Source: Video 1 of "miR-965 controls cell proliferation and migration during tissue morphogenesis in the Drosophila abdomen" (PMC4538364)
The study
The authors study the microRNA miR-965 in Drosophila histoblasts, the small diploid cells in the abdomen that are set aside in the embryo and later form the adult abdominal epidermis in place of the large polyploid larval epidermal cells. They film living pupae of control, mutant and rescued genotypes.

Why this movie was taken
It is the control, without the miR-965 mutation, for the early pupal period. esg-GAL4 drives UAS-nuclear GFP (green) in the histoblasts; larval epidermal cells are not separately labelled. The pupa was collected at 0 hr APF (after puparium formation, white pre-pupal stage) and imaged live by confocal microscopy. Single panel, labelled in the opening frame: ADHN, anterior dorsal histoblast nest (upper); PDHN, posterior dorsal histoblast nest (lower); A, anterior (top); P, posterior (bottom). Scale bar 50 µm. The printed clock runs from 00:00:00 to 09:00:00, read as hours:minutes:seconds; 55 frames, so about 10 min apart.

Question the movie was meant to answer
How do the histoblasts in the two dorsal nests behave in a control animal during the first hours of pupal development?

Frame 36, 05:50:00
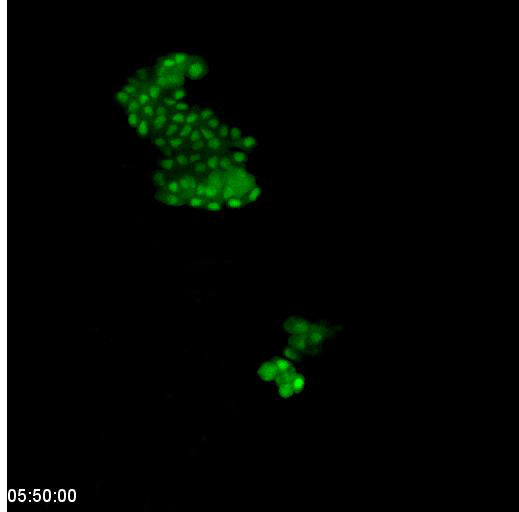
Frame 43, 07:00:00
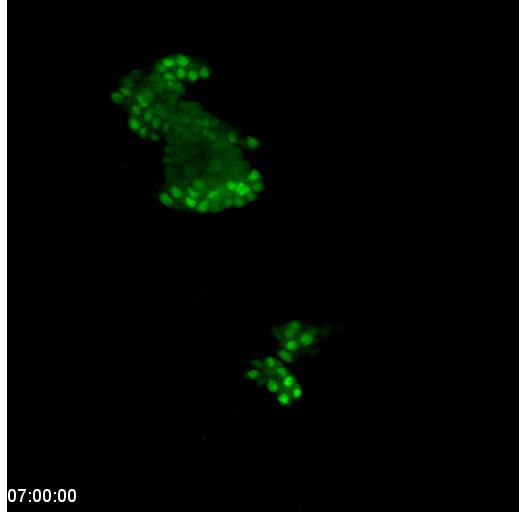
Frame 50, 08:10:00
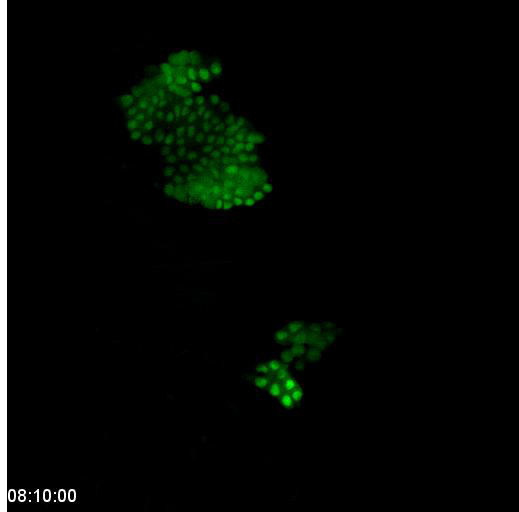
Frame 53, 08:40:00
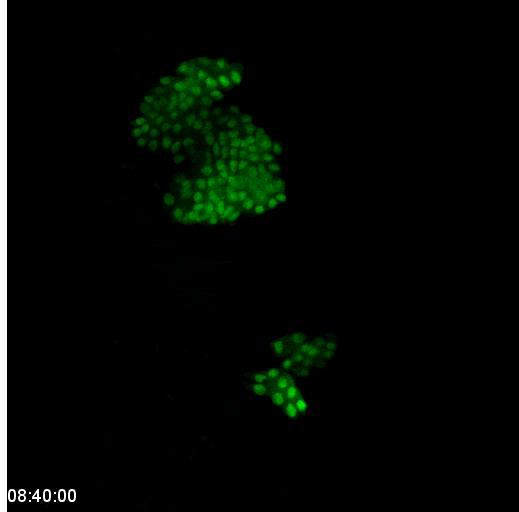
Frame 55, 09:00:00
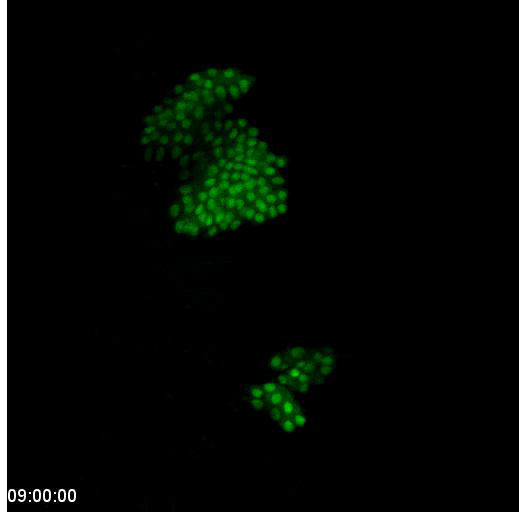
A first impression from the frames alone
Third-round mitoses sweep through the nest as a moving zone with two outward directions, unlike the scattered first-round entries. Seen: at 06:10 nuclear GFP disperses in a small patch in the anterior half. The patch passes through mid-nest by 06:40 and reaches the posterior cells by 06:50-07:00. Nuclei then re-form in the same anterior-to-posterior order (07:20, 07:40), and the posterior end disperses last (07:40-08:20). A second diffuse patch moves the other way, along the anterior flank (07:20-07:50) and then to the tip (08:10). In round one, entries were scattered among about 14 cells. Inference: either each cell's daughters inherit its phase, turning single early cells into contiguous patches, or neighbours adjust one another's Cdk1 activation. The slow advance, of order a micrometre per minute by eye, suits a gradient of timing better than a fast trigger wave. The notes call the order patterned but not a simple wave; round three looks more organised than that.

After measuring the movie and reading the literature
Dividing cells repeat a patchy order
In the one normal fly pupa filmed, a nest of abdominal cells divided patch by patch in its third round in much the same order as in its second, so the apparent moving wave need not be a new signal passing between cells.

The limits come first. This is one nest in one animal, cells were not tracked, the order was not reproduced in the mutant or rescue movies, and rounds one and three do not correlate directly beyond chance (19 of 300 null maps did as well, 57 of 300 at finer smoothing).

Histoblasts wait in G2 through larval life and then divide three times with almost no growth. GFP leaves the nucleus in mitosis, so a smooth green patch marks dividing cells. The first reader saw such a patch travel through the anterior nest in round three. It is there: shoulder near 6:10, mid-nest 6:50-7:10, posterior interior last at 7:40-8:20, with another patch crossing the flank towards the tip. It is not a focus band, since neighbouring nuclei stay sharp, cytoplasmic signal is kept and more nuclei return.

The description is too simple, though. The rim and inner notch start as early as the shoulder, and about half of 1,014 mapped stations divide within the same 30 minutes. Nor is round three clearly more organised than round one. Round one also passes through mid-nest, then shoulder and flank, then posterior interior, and local order is similar in all rounds, at most slightly weaker in round one.

What is seen is recurrence. The round-two map predicts the round-three map: rho 0.71, reached by 0 of 300 rotated or mirrored maps. In about 26 non-overlapping blocks the median is 0.74, significant in 35 of 36 grid placements. Of 254 overlapping stations late in round two, 215 were late again in round three, against 91 of 657 others. Round one predicts round two less firmly (0.57; 0.45 at finer smoothing).

Why is untested. Daughters keeping their mother's phase and staying adjacent is the simplest reading. A patchy prepattern would look the same. Coupling is not needed for round three, but the fall in spread from round one to two (SD 45 to 35 min) leaves it possible.

The source paper calls these divisions synchronous and prints only stills. Ninov 2009 already calls them metasynchronous and shows two neighbours and their daughters dividing together. What remains new is the nest-wide recurrence from round two to three, in one nest: a modest extension. The deciding test is lineage tracking in several control nests, comparing the mother's division time with that of current neighbours.

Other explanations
1. Fixed tissue prepattern (String or ecdysone response) acting in every round (about 27%). For: same places early and late; cells hardly move. Against: separate early sites at shoulder, notch and rim rule out a single simple gradient, not a patchy prepattern. Not excluded by any test here.
2. Neighbour coupling of mitotic entry (about 13%). For: about half the stations enter R3 within 30 min, SD falls from R1 to R2, R2-on-R1 slope 0.72. Against: no further fall from R2 to R3, reduced-major-axis slope 1.01 for R2-R3, and no clear rise in local order; slope below 1 is also what noisy times give.
3. Moving defocus (under 3%): sharp neighbours, kept cytoplasmic signal, more nuclei afterwards. z-planes were not available.
4. Bleaching, display scaling or residual drift (about 2%): the overall dimming is gradual and cannot make a local reversible loss; drift is small until frame 49, after which the nest shifts and the last R3 times are less sure.

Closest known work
Nearest: PMC2672598 (Ninov 2009), passages opened. Says the first histoblast divisions within segments are metasynchronous, about 2.5 h each, with random clusters after the three prepupal cycles; a clone cell and a wild-type neighbour enter mitosis together, and their daughters do so again at 200 min. Same: cells, rounds, graded synchrony, phase kept over one division in a pair of cells. What is left as new: a nest-wide map showing that patch order in round two recurs in round three, in one nest.

PMC8967408 (Curr Biol 2022), passages opened: cleavage cycles about 2.7 h; in the later expansion phase no obvious spatial pattern in cycle time, mother-daughter cycle times uncorrelated, narrow spread explains most rate oscillation. Differs: later stage, cycle length not phase.

PMC8933001 (eLife 2022), passages opened: real mitotic wave on release from G2 in notum sensory precursors, 3.14 um/min, needing cell-cell inhibition. Differs: cell type, single round, tested coupling.

PMC4538364: source paper, passages opened.

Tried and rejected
Chained assignment of times (nearest peak at the expected interval) gave rho 0.83, but it builds in correlation (its null mean was about 0.4, 95% up to 0.84), so it was replaced by fixed-window minima. The reduced-major-axis slopes in a check still come from the chained times. My first statement of equal organisation in all rounds used chained times; the fixed-window repeat keeps it only approximately. GFP level as predictor of lateness: weak, rho 0.15-0.26. Row-averaged kymograph: too coarse for a C-shaped nest. Video 4 and Video 2 maps: no correlation above null. Searches found no printed histoblast division wave.

